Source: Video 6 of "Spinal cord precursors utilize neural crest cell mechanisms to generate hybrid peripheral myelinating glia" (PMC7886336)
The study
In living zebrafish embryos, the authors ask where motor exit point (MEP) glia, which myelinate motor nerve roots, come from and what controls their development, using time-lapse imaging, mutants, drugs and lineage tracing.

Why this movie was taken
It tests whether matrix metalloproteinases matter for MEP glia. A foxd3:mcherry;nkx2.2a:megfp embryo was treated with GM6001 (global metalloproteinase inhibitor; 100 µM in 1% DMSO) from 36 to 72 hours post-fertilization (hpf); a separate movie shows a control embryo. Green: membrane GFP in nkx2.2a+ cells (lateral floor plate and derivatives, including perineurial glia). Magenta: foxd3 reporter mCherry, which labels MEP glia and neural crest-derived cells; MEP glia carry both markers. Left panel, both channels; right panel, magenta only. Spinning disc confocal of the trunk, apparently in lateral view. Stated timing: every 10 min, 48 to 72 hpf, played at 10 frames per second; the file has only about 116 distinct frames, so exact coverage is uncertain. No clock or scale bar is visible in the frames supplied. The white arrow was added by the authors; the caption does not explain it.

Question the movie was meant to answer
With metalloproteinases inhibited, what do foxd3+/nkx2.2a+ cells do near the motor exit point over time, and where are they located?

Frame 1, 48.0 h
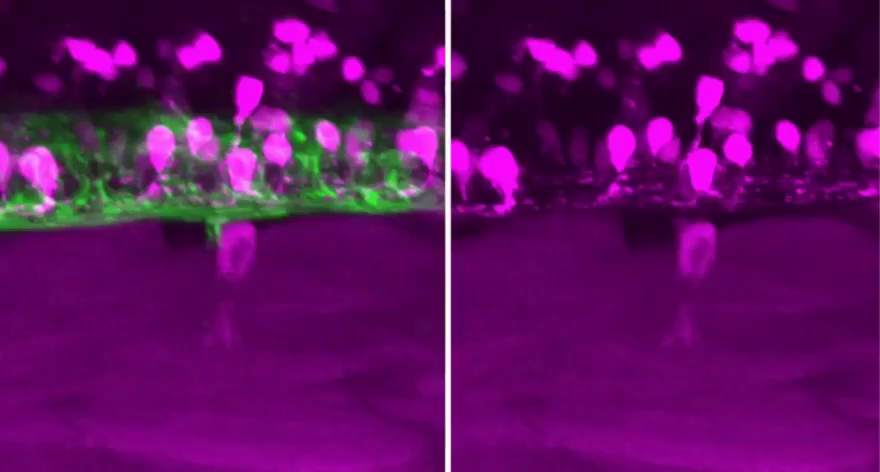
The ventral spinal cord already has nkx2.2a+ membrane protruding through a motor exit point, the gap where motor axons leave for the muscle. In normal zebrafish, motor nerves draw glia from two sources: neural crest cells arrive from outside, while perineurial glia and MEP glia leave the cord through the exit point, the latter to myelinate the root. Leaving means crossing the cord's basal lamina, and neural crest cells often use metalloproteinases to loosen matrix or cut adhesion and signalling proteins. GM6001, present since 36 hpf, tests whether MEP glia need these enzymes too.

At this stage nkx2.2a membrane fills the ventral cord and forms a dense band along its edge, with one short stub below. In the study's control embryo, foxd3+/nkx2.2a+ cells already straddle the exit point at this age; here no double-positive cell has clearly done so. Many brightly foxd3+ cells within the cord are pear-shaped with ventral processes. They look like neurons, and similar cells stay in the control cord, so the reporter alone does not make them MEP glia. One dimmer foxd3+ cell lies outside, against the stub, with faint branched signal farther along the presumed nerve path. It shows no clear membrane GFP, so it is probably crest-derived, perhaps part of a dorsal root ganglion, which crest cells form beside the motor root [PMC4181976].

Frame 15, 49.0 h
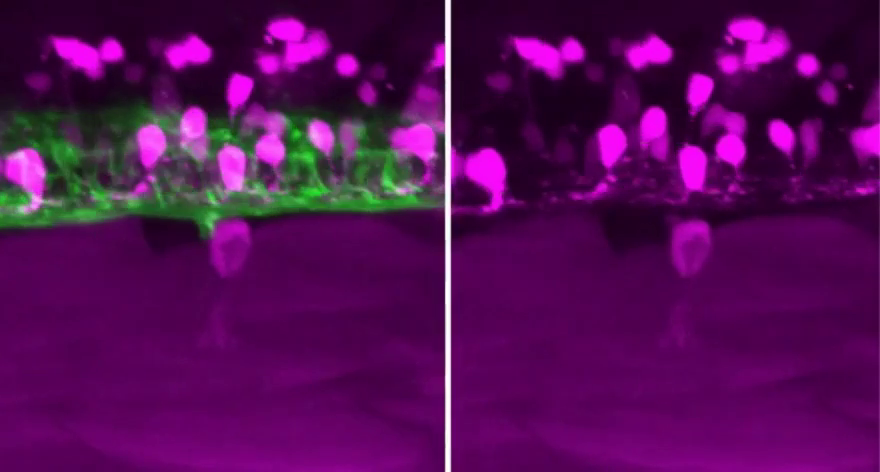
The motor exit point stays essentially quiet over this hour: no foxd3+/nkx2.2a+ cell leaves the cord. The nkx2.2a+ membrane stub neither lengthens along the presumed nerve nor is followed by a cell body, so its owner is probably anchored at the cord edge, holding or probing the exit point. The foxd3+ cell just outside keeps its place against the stub and rounds slightly, still without clear membrane GFP of its own, and the faint branched signal beyond it does not advance. A small common shift of all the tissue is drift, not migration.

Inside the cord, foxd3+ cell bodies hold their positions while their fine processes and the puncta along the ventral cord keep rearranging. The process below the dorsal-most pear-shaped cell becomes thinner and beaded, so these cells remain active under GM6001. The stillness at the exit point fits a block on exit, but one hour cannot separate that from a normal pause before migration.

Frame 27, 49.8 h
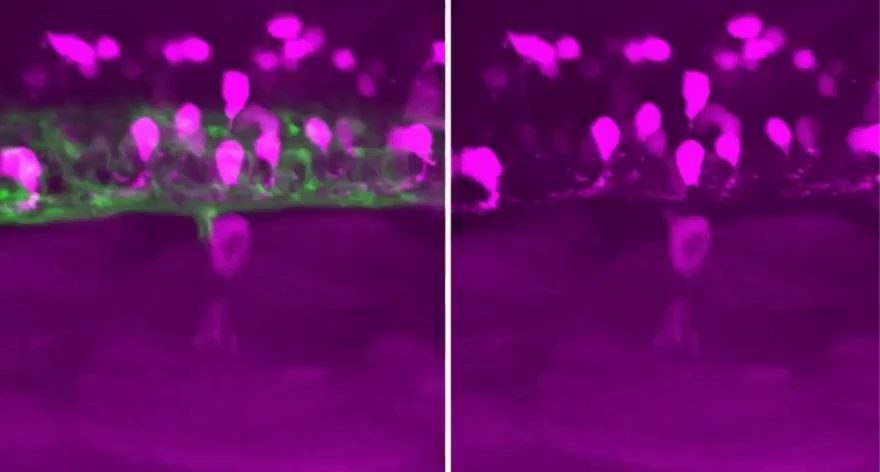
The exit point still holds: no foxd3+/nkx2.2a+ cell crosses the cord edge under GM6001. The nkx2.2a+ stub keeps its length and brings no cell body with it. The foxd3+ cell outside stays against it, with no clear membrane GFP of its own. In the latest frame this cell shows a small point toward the stub, possibly a contact process, but GFP fades throughout the cord and background rises in that same frame, so a shift in focus or exposure could have revealed it. That fading is not loss of nkx2.2a expression.

Inside the cord, one foxd3+ cell beside the exit-point level changes from a rounded body to a tapered one with a thicker ventral process, and keeps that shape. Cytoplasmic beads appear along the dorsal-most cell's process, then largely disappear. These cells are probably remodelling processes rather than migrating, so the drug has not simply stopped cell motility. A normal pause before exit remains possible.

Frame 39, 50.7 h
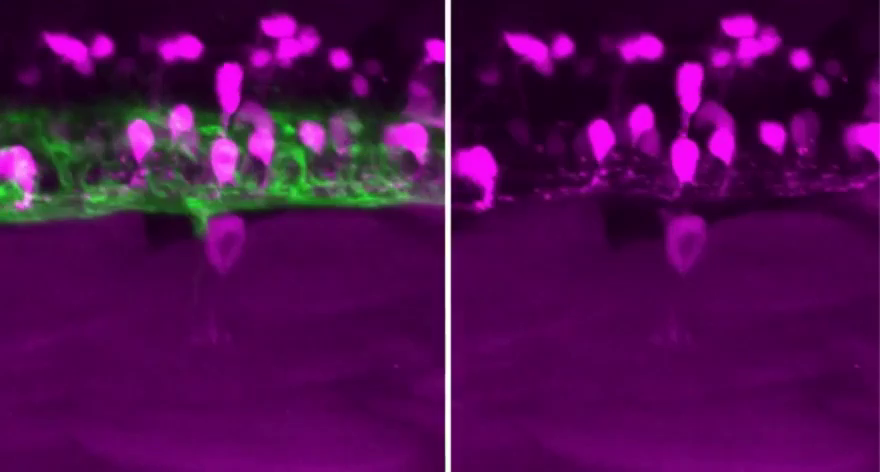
The exit point still releases no foxd3+/nkx2.2a+ cell under GM6001. The nkx2.2a+ stub stays anchored at the cord edge. Its base looks brighter and broader in the latest frame, but no cell body bulges into it. The foxd3+ cell outside remains against it, still without clear membrane GFP of its own. A very faint thread runs ventrally from the stub, possibly a fine glial process along the nerve, though too weak to assign.

GFP returns abruptly along the whole cord, confirming that the earlier fading was optical. The dark pocket beside the root, visible before that fading, reappears and the distal foxd3+ signal dims in the same step, so neither shows matrix opening or process retraction.

The clearest change is inside the cord: the dorsal-most foxd3+ cell broadens dorsally, tapers into a wedge, then becomes a slim club with a thicker process root. It reshapes without relocating, so the cytoskeleton is probably still active, and exit, if blocked, is not explained by general paralysis.

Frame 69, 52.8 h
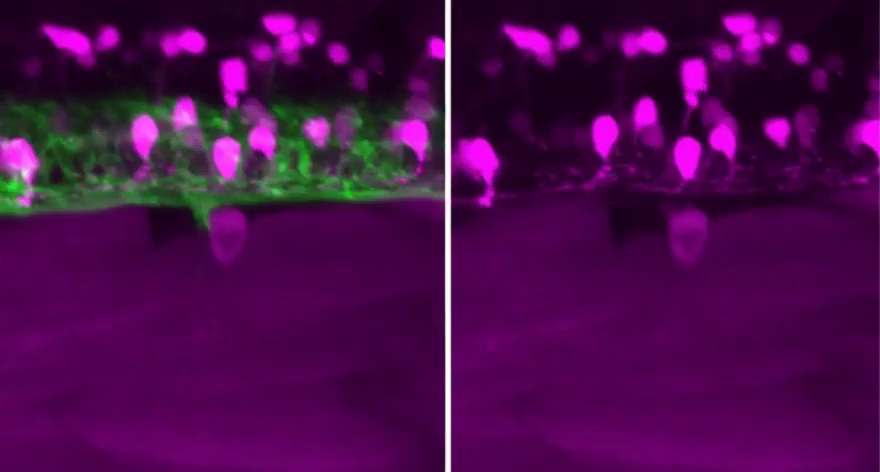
The exit point stays closed to cell bodies: no foxd3+/nkx2.2a+ cell crosses the cord edge under GM6001, now nearly five hours into the movie. The nkx2.2a+ stub remains a short wedge rooted at the cord edge. The foxd3+ cell outside stays against it, without clear membrane GFP of its own. Its ventral tip becomes blunter and the branched signal farther along the nerve fades almost away. That could be retraction of fine processes, but the fade begins as the whole image dims, so a focus change may contribute.

Inside the cord, the dorsal-most foxd3+ cell shortens while a swelling forms at its process root, extends ventrally as a chain of beads, and ends as a stub under the body. Cytoplasm is probably being redistributed along a thin process; early fragmentation or stress is possible, though the body persists. Bright foxd3+ cells of this neuron-like shape, some with beaded processes, also stay inside the control cord. Its failure to exit therefore says nothing about the drug; the informative cell would be one at the ventral cord edge carrying both markers.

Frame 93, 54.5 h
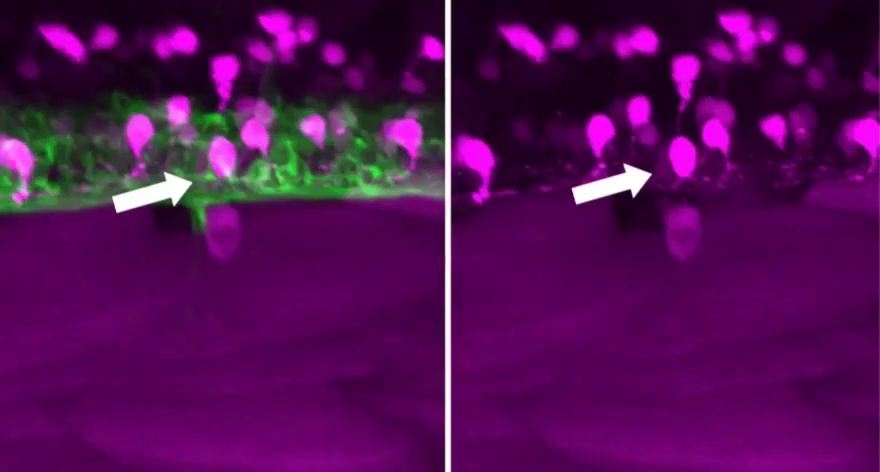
A dim foxd3+ cell now stands out in the ventral cord above the exit point, and the authors' arrow points to it. It lies against the exit-point side of the bright oval foxd3+ cell, clear by about 54.3 h, and shows no ventral movement. Its weak foxd3 signal and place near the floor plate suit an MEP glial progenitor, because MEP glia arise in the lateral floor plate [PMC10562931] and the double-positive cells of the control embryo are also much dimmer than their pear-shaped neighbours. Membrane GFP around it is too crowded to assign to this cell. The oval neighbour, brighter and with nkx2.2a membrane over its lower end, looks like a neuron and is a weaker candidate.

Outside, the nkx2.2a+ stub still lies against the foxd3+ cell, and neither advances. Nearby nkx2.2a+ membranes form brighter strands and loops, and the dorsal-most foxd3+ cell re-extends its stub into a beaded process, so protrusive activity continues.

In the control embryo, double-positive cells already occupy the exit point at this age. A candidate still above it fits a delay or block under GM6001.

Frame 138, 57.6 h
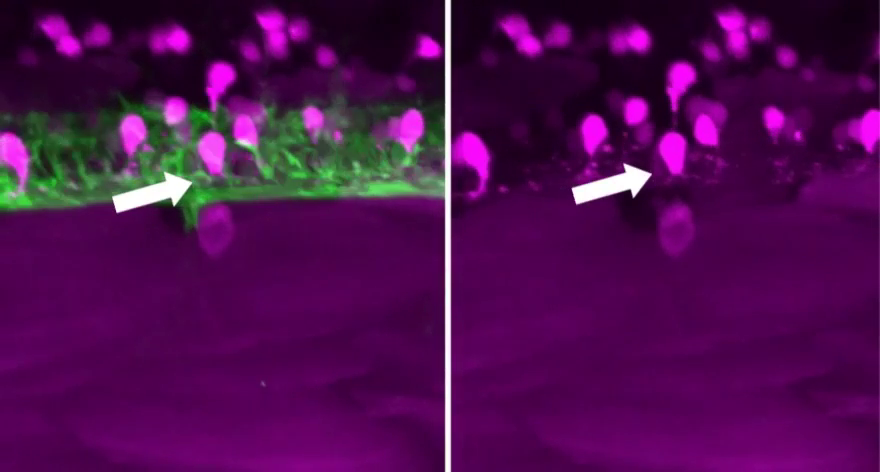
The dim foxd3+ cell at the authors' arrow stays above the exit point under GM6001, keeping its place and its weak signal for three hours. No foxd3+ process extends from it through the cord edge, and the nkx2.2a+ stub below neither lengthens nor leaves the outside foxd3+ cell. In the control embryo this is when a double-positive cell leaves: between about 55 and 57 h it stretches along the nerve and its body follows. The contrast fits a metalloproteinase requirement, although one cell in each embryo cannot exclude normal variation.

The bright oval neighbour passes from an oval to a teardrop. nkx2.2a membrane spreads over much of it by 55.5 h, then withdraws while GFP nearby stays bright, probably as another cell's process sweeps across it.

Nearby nkx2.2a+ processes form a broad foot at the ventral edge, spread along it, then break into shifting strands. By 57.6 h one bright strand meets the lower end of the adjacent foxd3+ cell. Protrusive activity therefore persists, and simple immobility does not explain the missing exit.

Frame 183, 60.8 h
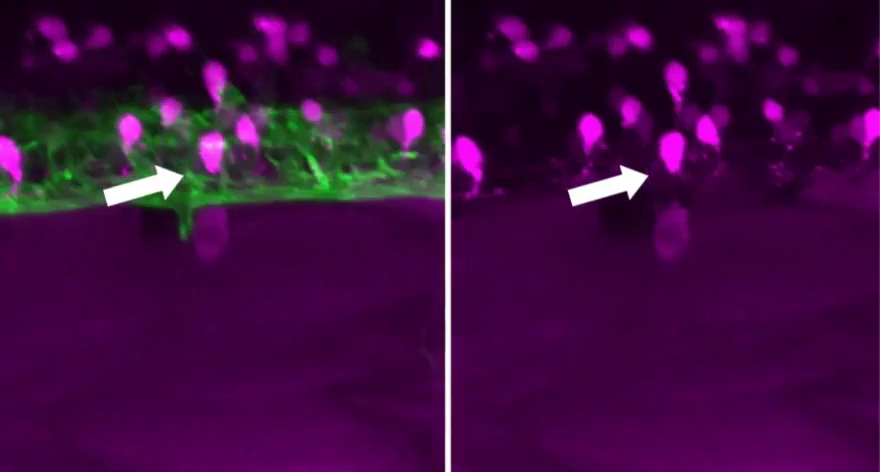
The dim foxd3+ cell still holds above the exit point under GM6001, while the nkx2.2a+ process below it begins to grow. The stub slims from a wedge into a finger and becomes about a third longer by 60.2-60.8 h, beside the outside foxd3+ cell. The exit point therefore admits a thin process, but no cell body follows. The finger could be the dim cell's leading process or belong to a perineurial or oligodendrocyte-lineage neighbour; it carries no clear foxd3 signal.

Around 60.2 h, membrane GFP also covers much of the bright oval cell next to the dim one and runs from its tapered end to the cord edge; by 60.8 h only a patch remains. This is more likely a passing process than exit by that neuron-like cell.

A rounded nkx2.2a+, foxd3-negative body appears beside the dorsal-most cell by 58.7 h, stands out most at 59.8 h, then becomes angular. A thick, lobed process in the ventral cord meanwhile resolves into thin strands. Both probably belong to oligodendrocyte-lineage cells, which can express nkx2.2a. Their activity again argues against general paralysis.

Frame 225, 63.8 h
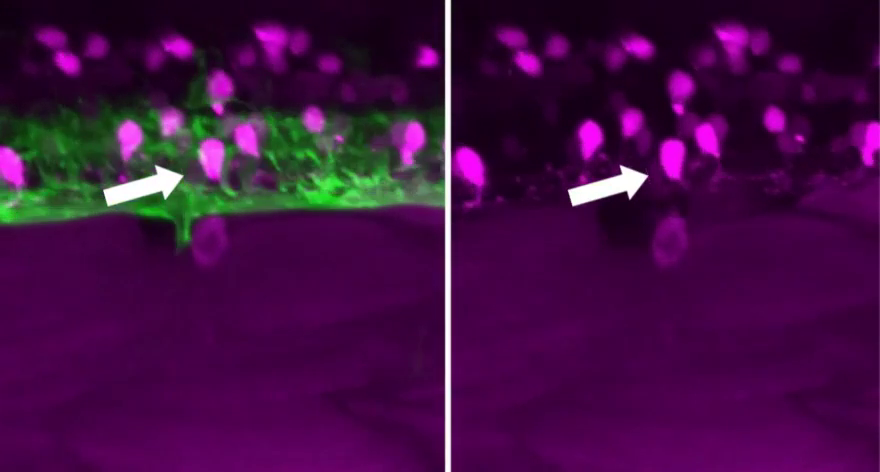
The dim foxd3+ cell remains above the exit point under GM6001, but it now lines up with the nkx2.2a+ process leaving the cord. From about 62.3 h a bright nkx2.2a+ strand runs from its ventral end through the dense edge band to the base of the finger. This is the arrangement expected of a cell sending a leading process ahead of its body, although a neighbour's membrane lying along the same path would look alike. The finger reaches its greatest length of this interval around 63.2 h, beside the outside foxd3+ cell, then shortens again, and no body follows it.

Elsewhere whole cells still move. The foxd3-negative nkx2.2a+ body beside the dorsal-most foxd3+ cell passes over it by 61.8 h, sits on its other side as an angular body by 62.3 h, then stretches back against it by 63.8 h. It is probably an oligodendrocyte-lineage cell exploring the cord, so GM6001 has not stopped migration within the tissue.

Farther along the cord, nkx2.2a+ processes gather into a dense tuft at the ventral edge without crossing it, consistent with, but not proof of, an intact boundary.

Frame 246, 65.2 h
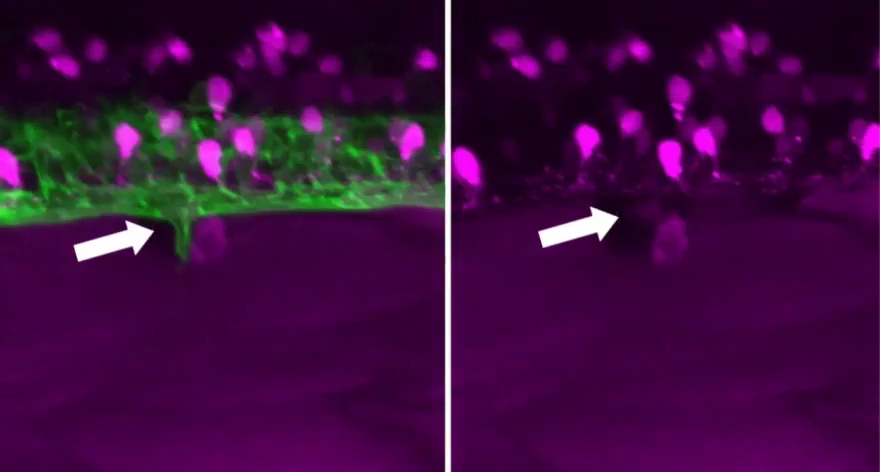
The dim foxd3+ cell finally moves: between 64.0 and 64.4 h its body drops from the ventral cord into the edge band at the exit point. Its signal fades beside the bright oval cell just as it rises below; at 64.2 h it spans both places as two joined lobes, and afterwards the upper place stays empty. The shift is about one cell width in under half an hour, and the authors' arrow follows it. Such a quick jump after hours of waiting suggests that the soma is pulled along a process already in place. Still neighbours and steady background argue against a focus change.

The cell settles within nkx2.2a+ membrane at the finger's base, making a foxd3+/nkx2.2a+ MEP glial progenitor the best reading, although overlap in projection cannot prove that one cell carries both markers. It then remains at the cord edge through 65.2 h.

The finger draws back into a short wedge by about 64.5 h and re-extends by 65.0 h, beside the outside foxd3+ cell. The progenitor can thus reach the boundary under GM6001 but has not crossed it; the control cell was out by about 57 h.

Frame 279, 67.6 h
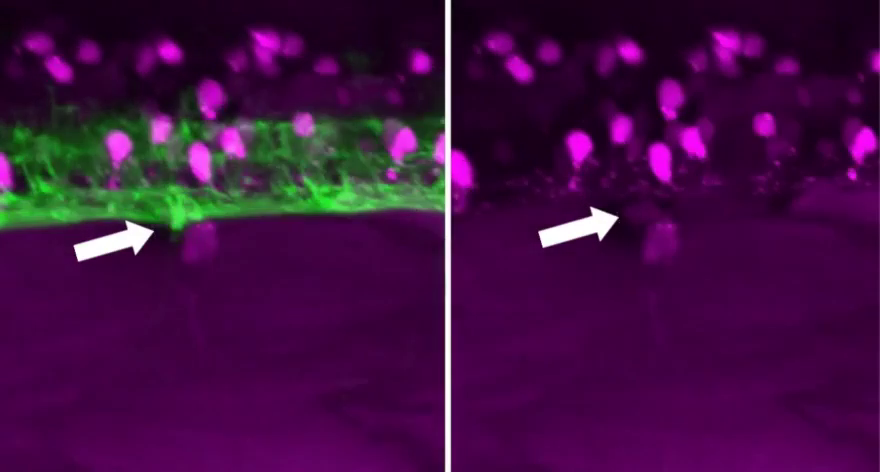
The dim foxd3+ cell stays lodged at the exit point under GM6001 while the nkx2.2a+ process beneath it collapses. Its body flattens slightly along the cord edge but does not pass below it. The finger broadens by 66.4 h and briefly sharpens at 66.8 h with a bright tip. Between 67.1 and 67.6 h it shrinks to a short stub as bright membrane gathers in a rounded, looped profile at the cord edge. That profile surrounds and overlaps the dim foxd3+ body, so membrane pulled back from the root is probably gathering around this cell; folded membrane of a neighbour could look similar.

If the finger is its leading process, the progenitor is probing the root and pulling back instead of following it out. An MEP glial cell held at the boundary is now likelier than an extension of the outside foxd3+ cell, from which the dim body remains distinct.

The outside foxd3+ cell stays in place and becomes more angular, while a faint thread appears ventral to it, probably a process along the nerve. Arrival at the edge without passage fits a barrier-crossing defect.

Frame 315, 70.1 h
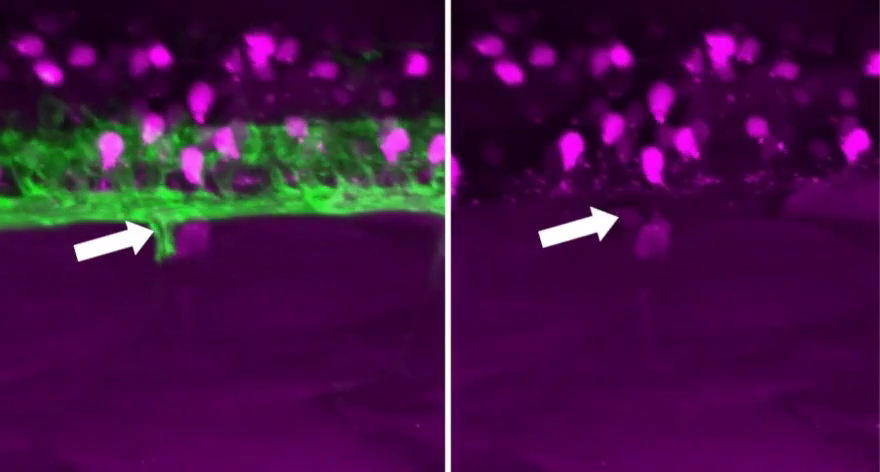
The nkx2.2a+ process at the exit point quickly reverses its retraction and regrows along the root under GM6001, while the dim foxd3+ body at its base stays at the cord edge. The stub re-extends by 68.0 h, becomes a slender finger by 68.4 h, then widens by 68.8 h into a two-edged process with a small splayed foot. It holds that form to 70.1 h, alongside the outside foxd3+ cell. The paired edges are probably the two membranes of one broader process, or parallel processes flanking axons.

The rounded membrane at the cord edge flattens as the process grows. The dim foxd3+ body becomes more compact and keeps its place within the edge band, so the collapse of the process was temporary but the cell did not use its regrowth to leave.

The process itself carries no clear foxd3 signal. It could still be a thin extension of this dim cell, too fine to show the weak reporter, or it could belong to a perineurial glial cell beside it; the movie cannot decide. Under inhibition, the exit point admits a process but still no double-positive cell body.

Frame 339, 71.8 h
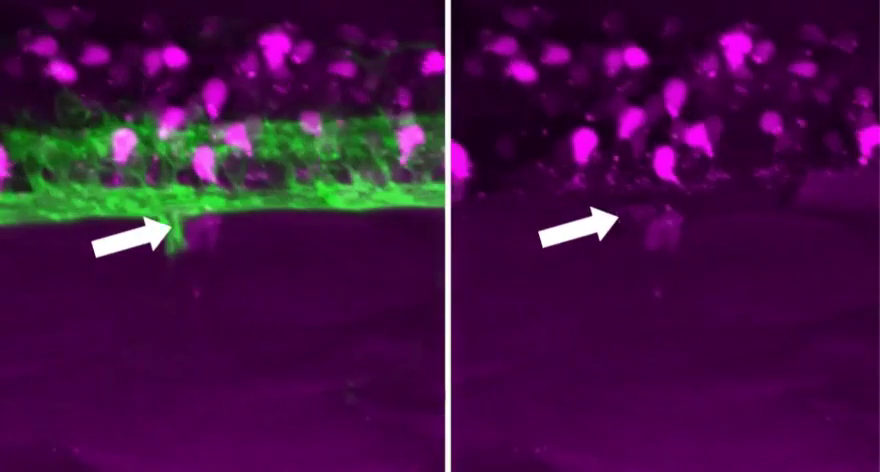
The dim foxd3+ cell remains at the exit point under GM6001, nearly eight hours after it dropped to the cord edge, and its body has still not passed onto the root. The two-edged nkx2.2a+ process beneath it keeps its length until about 71.5 h, then looks slimmer at 71.8 h, without advancing. Stalling at the gateway rather than deep in the cord suggests that this cell can delaminate and find the exit but cannot complete the crossing.

The outside foxd3+ cell stays in place but dims and develops a notched ventral edge by 71.8 h, while the thread beneath it gives way to a small spot. It is probably reshaping its processes, although a focus shift could contribute. A thin foxd3+ streak along the cord edge comes and goes, too briefly to identify.

In the control embryo a double-positive cell leaves by about 57 h and occupies the nerve by now. That contrast supports a metalloproteinase requirement at the boundary, but one embryo and a broad inhibitor cannot show which enzyme, which cell, or whether matrix cleavage or signalling is responsible.

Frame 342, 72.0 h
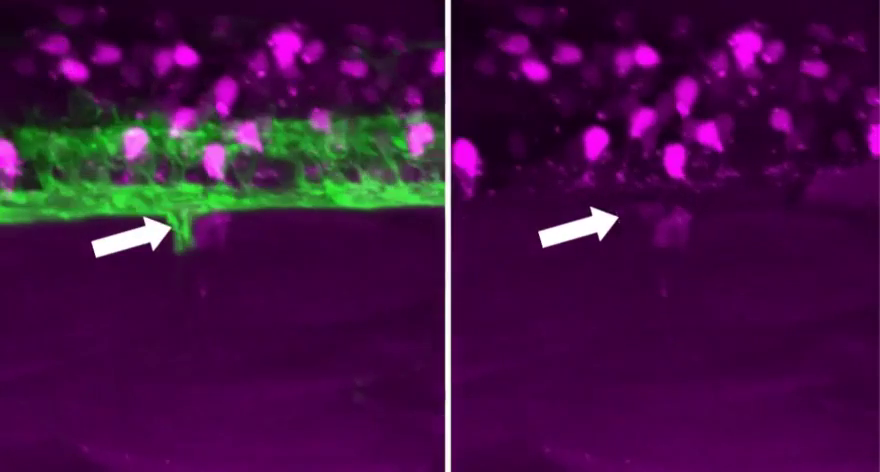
The exit point ends the movie under GM6001 with a dim foxd3+ cell still at the cord edge and an nkx2.2a+ process reaching the root beneath it; no foxd3+/nkx2.2a+ cell body has come out. Only the last frame differs, and much of that difference is a shared drift of the tissue. The process again shows separate strands flaring from the cord edge, at about the same length, so its slimming at 71.8 h was a brief change of shape or focus, not the start of withdrawal.

The outside foxd3+ cell keeps its notched edge beside the process, and the spot beneath it becomes a faint short streak again, so that thread was probably never fully retracted. Inside the cord, the bright oval cell stays above the root with a shorter ventral taper, while the dorsal-most cell forms a small swelling at its process root; both look like neurons and their staying is expected. Process remodelling thus continues to the end without exit of the stalled cell.

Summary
In the zebrafish trunk, glia that ensheathe motor roots must cross the cord's boundary at the motor exit point. Under GM6001 a probable MEP glial progenitor reaches that boundary late and does not pass it. It is a dim foxd3+ cell, clear by about 54.3 h in the ventral cord beside a brighter, neuron-like oval cell. It waits there until 64.0 h, drops about one cell width to the cord edge by 64.4 h, and stays there to 72.0 h. An nkx2.2a+ stub, present at 48.0 h, lengthens into a finger by 60.8 h, collapses by 67.6 h and regrows by 68.8 h, with no body following.

Inside the cord, foxd3+ processes remodel throughout, and an nkx2.2a+, foxd3-negative cell, probably of the oligodendrocyte lineage, changes position between about 58.7 and 63.8 h. Cells therefore still move and protrude. Failed exit fits metalloproteinases acting at the boundary, by cutting matrix or signalling proteins, but neither mechanism is visible.

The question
Largely answered for this embryo. With metalloproteinases inhibited, the best foxd3+/nkx2.2a+ candidate stays in the ventral cord above the root (54.5 to 64.0 h), moves to the exit point (64.0 to 64.4 h) and stalls at the cord edge (65.2, 67.6 and 72.0 h). In the control embryo, double-positive cells straddle the exit point at 48 h, and one moves onto the nerve between about 55 and 57 h.

The candidate's double identity is probable, not proven: it sits within nkx2.2a membrane, which closes around it at 67.4 h, but neighbours overlap it. The outside foxd3+ cell is there from 48.0 h and shows no clear membrane GFP. A metalloproteinase requirement also needs more embryos and vehicle controls.

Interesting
1. The candidate moves in one quick step after a nkx2.2a+ strand has linked it to the finger, then stalls. GM6001 may spare delamination and movement of the soma within the cord but prevent passage through the boundary. High confidence in the step, moderate in identity. Test: sparse membrane and nuclear labelling with a laminin reporter, then drug washout.

2. The nkx2.2a+ process stays outside for hours. Normal oligodendrocyte progenitor processes sample the root for no more than about 10 min, but linger over an hour if MEP glia are ablated [PMC4181976]. The finger may be the stalled cell's leading process, a perineurial glial process, or a progenitor process left unrepelled because no MEP glial cell is on the root. Low confidence in identity. Test: an olig2 reporter with sparse nkx2.2a membrane labelling in treated embryos.

3. The outside foxd3+ cell stays by the exit point for 24 hours and dims. A crest-derived cell may be failing to spread along the nerve, or it may simply be a dorsal root ganglion cell, which would be expected to stay. Position is certain; cause is not, since bleaching and focus contribute. Test: sensory-neuron and Schwann-lineage markers in treated and vehicle embryos.

